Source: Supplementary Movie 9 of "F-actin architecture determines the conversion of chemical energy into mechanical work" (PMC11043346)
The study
The authors mix purified actin and skeletal muscle myosin II with other actin-binding proteins inside water-in-oil droplets (no cells), and measure network motion and ATP use together.

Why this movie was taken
It compares actin nucleators. Arp2/3 nucleates branched actin filaments; mDia1, a formin, nucleates linear ones. Columns, left to right: without nucleator; 300 nM Arp2/3; 300 nM mDia1; Arp2/3:mDia1 = 1:1; Arp2/3:mDia1 = 1:0.1 (300 nM total nucleator in the mixes). Actin is 6 µM, myosin 50 nM, profilin 3 µM. Top row: actin (red) and myosin (green; overlap looks yellow). Bottom row: NADH fluorescence (white) for the same column. In this coupled assay one NADH is oxidised, losing its fluorescence, for each ADP converted back to ATP, so the signal reads out ATP consumed. Confocal imaging of actin and myosin; printed clock 0 to 20 min, 21 frames, about 1 min apart. Scale bars 10 µm.

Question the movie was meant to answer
How do actin and myosin distributions and NADH signal behave over time under each nucleator condition, and do the conditions differ?

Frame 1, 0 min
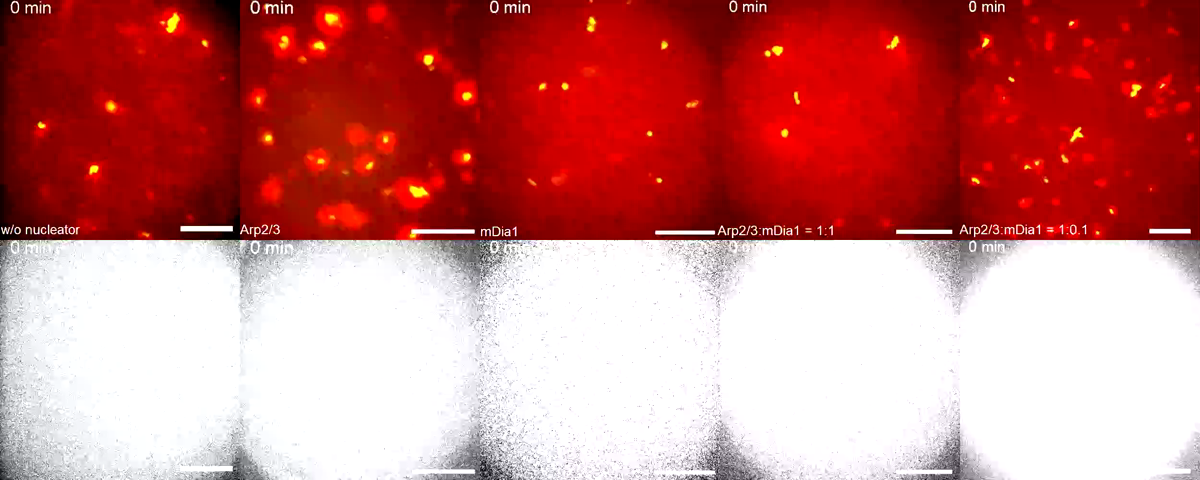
Each droplet holds a minimal actomyosin system. Actin monomers, many probably profilin-bound, add to filaments, and myosin II, which self-assembles into multi-headed thick filaments, hydrolyses ATP as its heads pull on actin. Arp2/3 starts new filaments as branches on existing ones, giving dense, short-filament networks, whereas mDia1 starts unbranched filaments and stays on the growing barbed end, feeding it profilin-actin. The experiment asks whether these architectures change how myosin rearranges actin and how much ATP is spent, with NADH loss as the meter.

Myosin is already gathered into compact foci in every droplet, so assembly began before the clock started. With Arp2/3 alone, actin stands in micrometre-scale clumps around many of these foci. These are probably dense branched networks that grew as clusters: the study's Arp2/3 droplets without myosin are patchy too, and Arp2/3 actin grows as clusters before myosin is added in another assay (PMC9669029). Myosin may compact them further, but is not needed to make them. With mDia1 or the 1:1 mix, actin is nearly uniform around a few small foci, suggesting either a fine, evenly spread filament mesh or actin still largely unassembled. The 1:0.1 mix holds many small actin patches, only some carrying myosin, so it resembles the Arp2/3 droplet more. Without nucleator, actin is mostly diffuse with sparse foci. NADH is high everywhere, but the display is saturated, so early ATP use could go unseen and starting levels cannot be compared.

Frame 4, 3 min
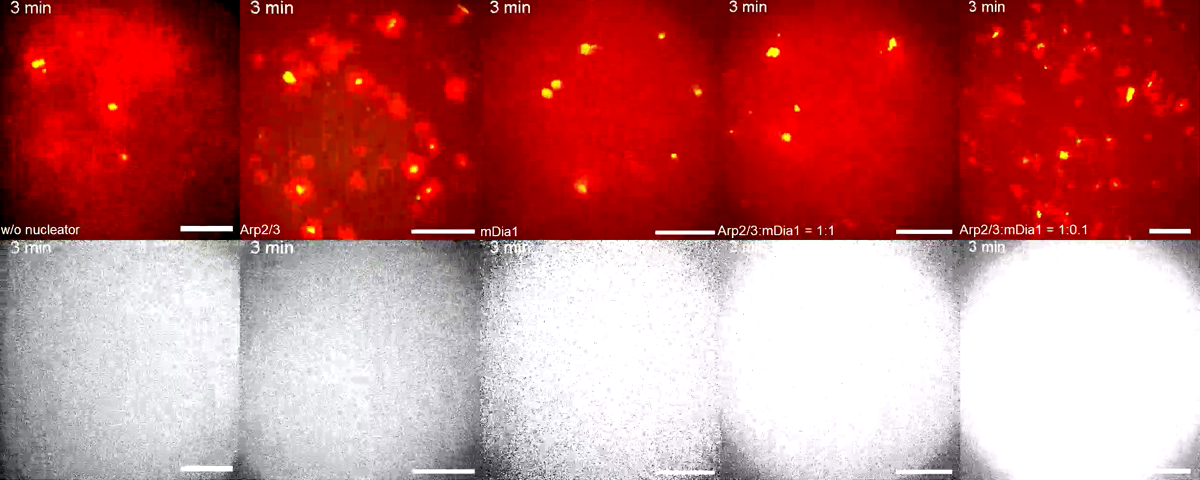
Myosin is now gathering actin without help from a nucleator. In that droplet, halos of actin build up around the myosin foci by 2 min, with a faint strand running from one pair of foci. By 3 min the actin has spread into a broad, uneven domain with fewer foci in view. Spontaneously formed filaments have probably become long and linked enough for myosin to pull material over many micrometres, though some foci may simply have left the focal plane.

With Arp2/3 alone, actin stays in separate clumps whose positions shift but which do not join into one network. Foci move in the mDia1 droplet while actin stays even, and two of them draw close together by 3 min. In the 1:1 mix, two foci that began about 2 µm apart join by 2 min, a short-range merger, while the other main foci shift only slightly. The 1:0.1 mix keeps its scattered patches.

NADH drops visibly without nucleator and with Arp2/3, consistent with ATP use. Bleaching is probably a small part, because the study's droplets lacking both actin and myosin stay at the display maximum for nearly 20 min. The other droplets remain largely saturated, so the rates cannot yet be ranked.

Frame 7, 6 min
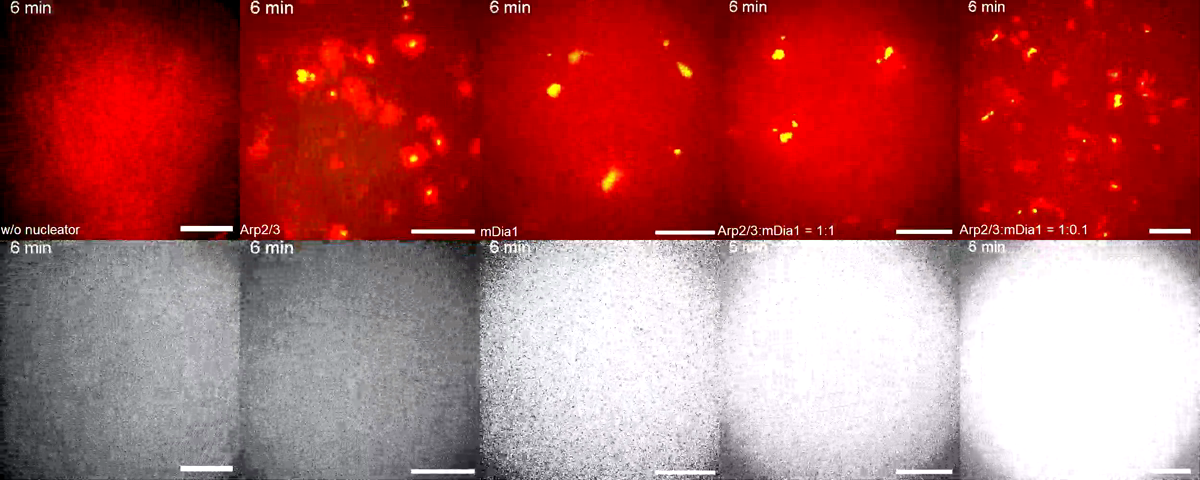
Without nucleator, actin is now moving as one body. All myosin foci are gone from view by 4 min, yet the smooth actin domain travels roughly 10 µm across the droplet between 3 and 6 min, its fastest shift so far. This supports my earlier reading of long-range pulling: a connected network is probably drawn along, with its myosin above or below the plane. A companion droplet without nucleator shows foci travelling into such a body, and s-nitro-blebbistatin, which blocks myosin's motor activity, prevents the gathering in another.

Myosin clusters are coarsening where mDia1 is present. Two neighbouring foci give way to one larger focus by 4 min, and the lowest one grows and elongates by 5 min, while the surrounding actin stays even. Myosin filaments probably slide along linear actin and pile up together without dragging much of it along. In the 1:1 mix a small focus closes on its neighbour, from about 5 to 3 µm, but the larger foci stay put.

The Arp2/3 clumps shift and some leave view, yet stay separate; the 1:0.1 mix remains scattered.

NADH without nucleator and with Arp2/3 keeps falling steadily, so ATP use probably continues even with no foci visible. The mDia1 and 1:1 droplets only begin to leave saturation, and 1:0.1 is still saturated.

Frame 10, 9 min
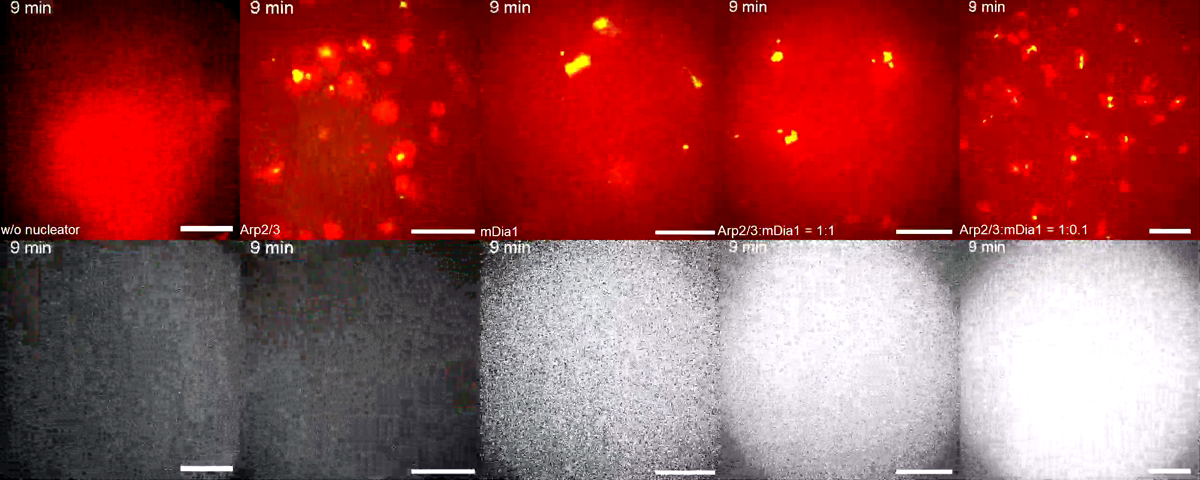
Without nucleator, actin is now drawing together as one body. The broad domain becomes denser and smaller and shifts a further 4 µm or so toward one side of the droplet, more slowly than before, leaving the opposite side dark. One myosin focus appears briefly at its edge at 8 min. This favours my option of a whole network moving, probably a connected mesh contracted by myosin outside the plane, though drift through focus could mimic part of it.

In the mDia1 droplet, myosin keeps coarsening: two foci approach by 7 min and give way to one large focus by 8 min. The lowest focus disappears, leaving a faint actin patch, so some actin does gather near myosin there, and another focus comes into view by 9 min. In the 1:1 mix the small focus reaches its neighbour at about 7 min and is part of one cluster by 9 min, so myosin merges there too, but only over a few micrometres; the other main foci barely move. Arp2/3 clumps stay separate, as do the 1:0.1 patches.

NADH is now low both without nucleator and with Arp2/3, so similar falls accompany very different actin organisation. mDia1 dims more slowly on this display, 1:1 only slightly, and 1:0.1 stays clipped in its centre.

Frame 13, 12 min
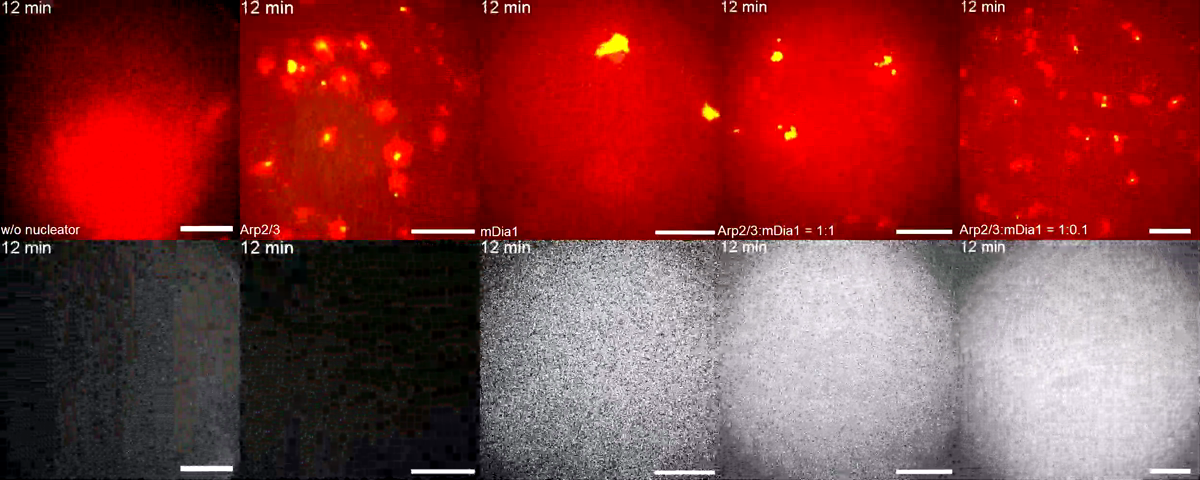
Myosin is still coarsening with mDia1, where the two largest foci approach by 10 min and join into one big cluster by 11 min. It becomes more compact by 12 min, with a little actin pressed against it. Another focus enlarges and travels about 5 to 6 µm near the droplet's side. It stays about 20 µm from the big cluster, so these two have not yet begun to converge. Linear filaments probably serve as tracks that bring myosin together while most actin stays spread out.

Without nucleator, the actin body keeps shifting slowly toward one side, still without visible myosin. Arp2/3 clumps stay separate, though a central one gains myosin signal; the 1:1 foci hardly move. In the 1:0.1 mix much of the myosin signal fades together at 10 min while the actin patches remain. One focus returns by 12 min, so a focus shift is likelier than myosin detaching.

NADH with Arp2/3 falls almost to the display floor, now below the no-nucleator droplet, so further ATP use there will be hard to read. This need not mean ATP has run out. The 1:0.1 droplet finally leaves saturation but stays bright despite its Arp2/3-like patches, so patchy actin alone does not predict the NADH display, although starting levels remain unknown.

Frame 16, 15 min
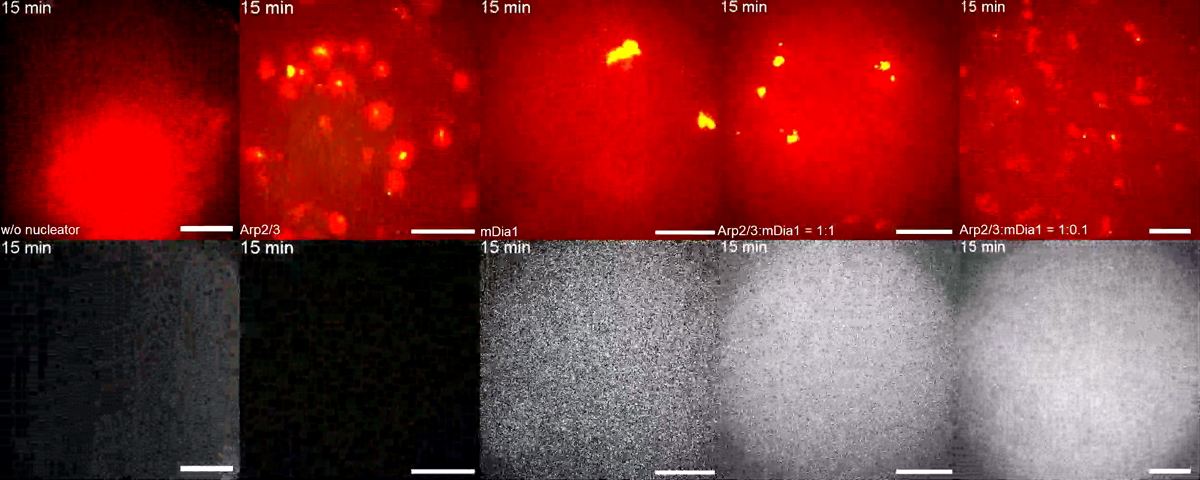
Rearrangement has slowed in most droplets, while NADH keeps falling wherever it can still be read. In the mDia1 droplet, the big myosin cluster changes shape but merges with nothing. It and the other focus each shift by about 2 µm, which narrows the gap between them from about 20 to 18 µm: slow convergence has begun. Coarsening probably slows because few, widely separated clusters remain. NADH there dims steadily, so ATP turnover may continue with little net movement: myosin heads can cycle inside a stalled cluster, and actin assembly also hydrolyses ATP. In the study's droplets with actin but no myosin, NADH dims much more slowly, so most of this loss probably reflects myosin.

In the 1:1 droplet, a new focus appears at 13 min and stays put, probably entering the plane, while its neighbours barely move.

Arp2/3 clumps remain separate, and the central one loses the myosin signal it had gained; the 1:0.1 patches also show less myosin, perhaps through focus drift. The no-nucleator actin body has nearly settled.

NADH with Arp2/3 has reached the display floor, whereas 1:1 and 1:0.1 dim only slightly.

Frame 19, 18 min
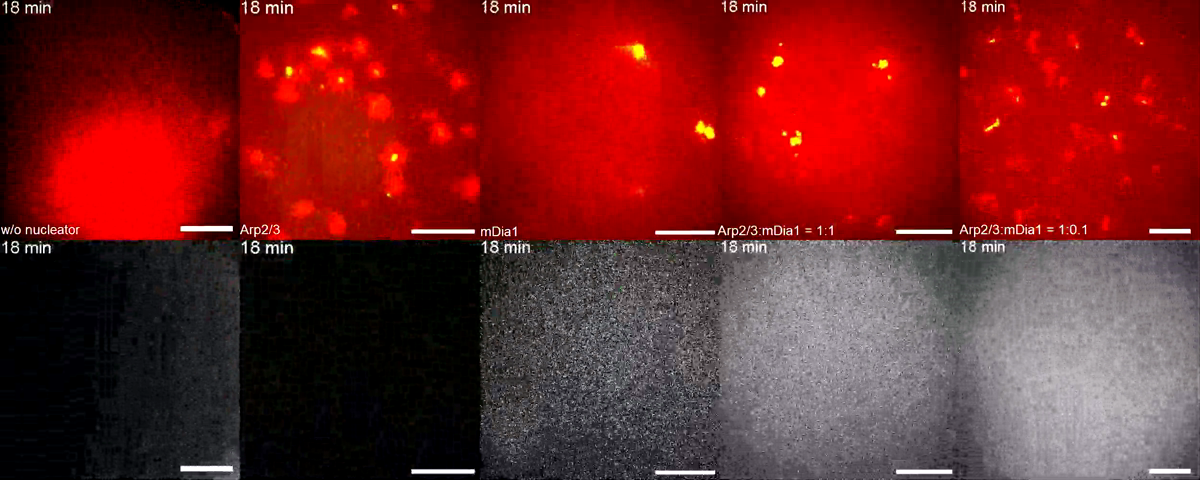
ATP use probably continues in the droplets that still have readable NADH, although little network motion remains. NADH falls clearly with mDia1 and by similar, smaller amounts in the 1:1 and 1:0.1 mixes, while the no-nucleator droplet nears the display floor. Bleaching alone probably cannot explain these falls, since droplets without actin and myosin barely dim in the study's control.

With mDia1, the large myosin cluster holds its elongated shape to 16 min, then is much smaller and rounder by 17 min, with a faint actin tail where its other end had been. Myosin may have contracted into a tighter aggregate, but part of it may have left the plane. The neighbouring cluster, now two-lobed, stays more than 15 µm away, so the two have not merged.

In 1:0.1, several actin patches show stronger myosin again, and an elongated focus appears by 17 min. This recovery favours focus drift over real myosin loss at 15 min, though recruitment is possible. The lowest main 1:1 focus enlarges slightly in place, probably by local gathering. Arp2/3 clumps stay separate, and the no-nucleator actin body is nearly still.

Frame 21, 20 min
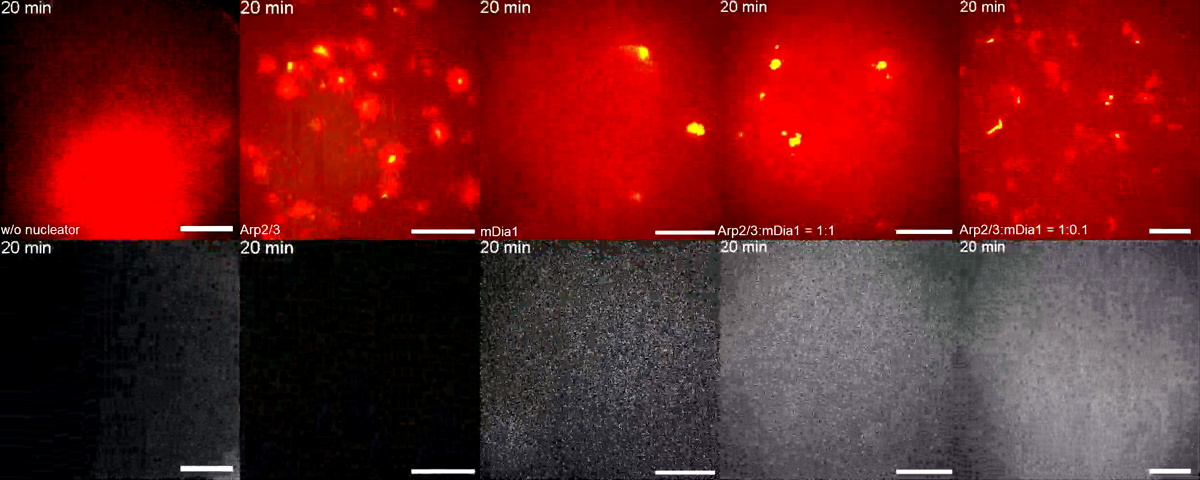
Local contraction continues at a few sites while the networks otherwise hold their arrangement. With mDia1, the two-lobed myosin cluster draws into one compact body by 20 min and shifts slightly inward, probably as its filaments slide together. The gap to the other cluster narrows to about 16 µm, so slow convergence continues. The other cluster loses myosin signal but keeps its actin tail, so my earlier idea of tightening there is now less likely than partial loss from the plane. Arp2/3 clumps stay separate, and two gain brighter myosin-rich centres, consistent with local gathering or a small focus shift. In the 1:1 mix one focus shrinks in place; the 1:0.1 patches persist.

NADH still falls in mDia1, 1:1 and 1:0.1, so ATP use probably continues despite little motion. NADH ends lowest with Arp2/3, then without nucleator, mDia1, 1:1 and 1:0.1. Actin pattern does not predict this order: patchy Arp2/3 and 1:0.1 sit at opposite ends. What the three slower droplets share is mDia1. The companion movie also shows NADH reaching its floor sooner without nucleator and with Arp2/3 than in the mDia1-containing droplets, but it does not repeat the order among those three. Saturated starts, separate displays and few droplets prevent a firm ranking of rates.

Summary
In each droplet, myosin II filaments pull on actin whose arrangement depends on how filaments start, and NADH loss tracks ATP regeneration. Myosin foci are present everywhere at 0 min. With Arp2/3, actin clumps sit around many foci and stay separate to 20 min. The study's myosin-free Arp2/3 droplets are patchy too, so branching itself probably makes the clumps. With mDia1, actin stays nearly even while myosin foci merge over many micrometres: several small foci at 0 min become two large clusters by 12 min, about 20 µm apart, which then close slowly to about 16 µm by 20 min. In the 1:1 mix, actin is also even; two short-range mergers occur by 2 min and at 7 to 9 min, but the main foci mostly hold their places. The 1:0.1 mix keeps scattered patches. Without nucleator, actin gathers around foci by 2 min, then travels about 10 µm as one body from 3 to 6 min and condenses off-centre by 12 min, probably pulled by myosin outside the plane. NADH falls in every droplet, reaching the display floor with Arp2/3 by 15 min and nearing it without nucleator by 18 min. It still falls elsewhere at 20 min, when little network motion remains.

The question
Largely answered for distributions, partly for ATP. Actin and myosin distributions clearly differ: separate clumps with Arp2/3 and patches with 1:0.1 (0 to 20 min), even actin with long-range myosin merging for mDia1 (to 12 min), even actin with short-range merging and mostly fixed foci for 1:1, and one off-centre actin body without nucleator (12 to 20 min). NADH declines in all. Without nucleator and with Arp2/3 it falls by over 20 display units per minute once unsaturated, against 11 to 13 in the three mDia1-containing droplets. The companion movie also shows the first pair reaching the floor sooner. Bleaching is probably minor, since droplets without actin and myosin barely dim. A full ranking is still not firm: NADH starts saturated, display scaling may differ between droplets, and one droplet stands for each condition here.

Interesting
First, NADH follows the presence of mDia1 better than the visible actin pattern: Arp2/3 and 1:0.1 both keep patchy actin, yet end at opposite extremes. Even a tenth as much mDia1 as Arp2/3 may slow ATP turnover. Myosin-free droplets lose NADH much more slowly, so most of the turnover is probably myosin's. I am fairly confident of the fast and slow groups, less of the cause. Unsaturated, calibrated NADH imaging while mDia1 is titrated from zero, with and without myosin, would test it.

Second, Arp2/3 droplets spend NADH as fast as the no-nucleator droplet without large-scale movement, so ATP use and contraction come apart. In another assay, dense branched networks cage myosin thick filaments, while mDia1 networks help them slide and contract (PMC9669029). Caging may also explain why foci travel less in the 1:1 mix than with mDia1 alone, though less mDia1 may simply leave fewer tracks. Tracking foci in 3D while varying each nucleator separately would distinguish these.

Third, without nucleator, actin condenses as one off-centre body while almost no myosin is visible. A companion droplet shows foci entering such a body and a faint myosin glow remaining inside, and s-nitro-blebbistatin stops the gathering in another. Contraction of a connected network is therefore likely. Where the myosin sits in this droplet is still a guess; Z-stacks would show it.

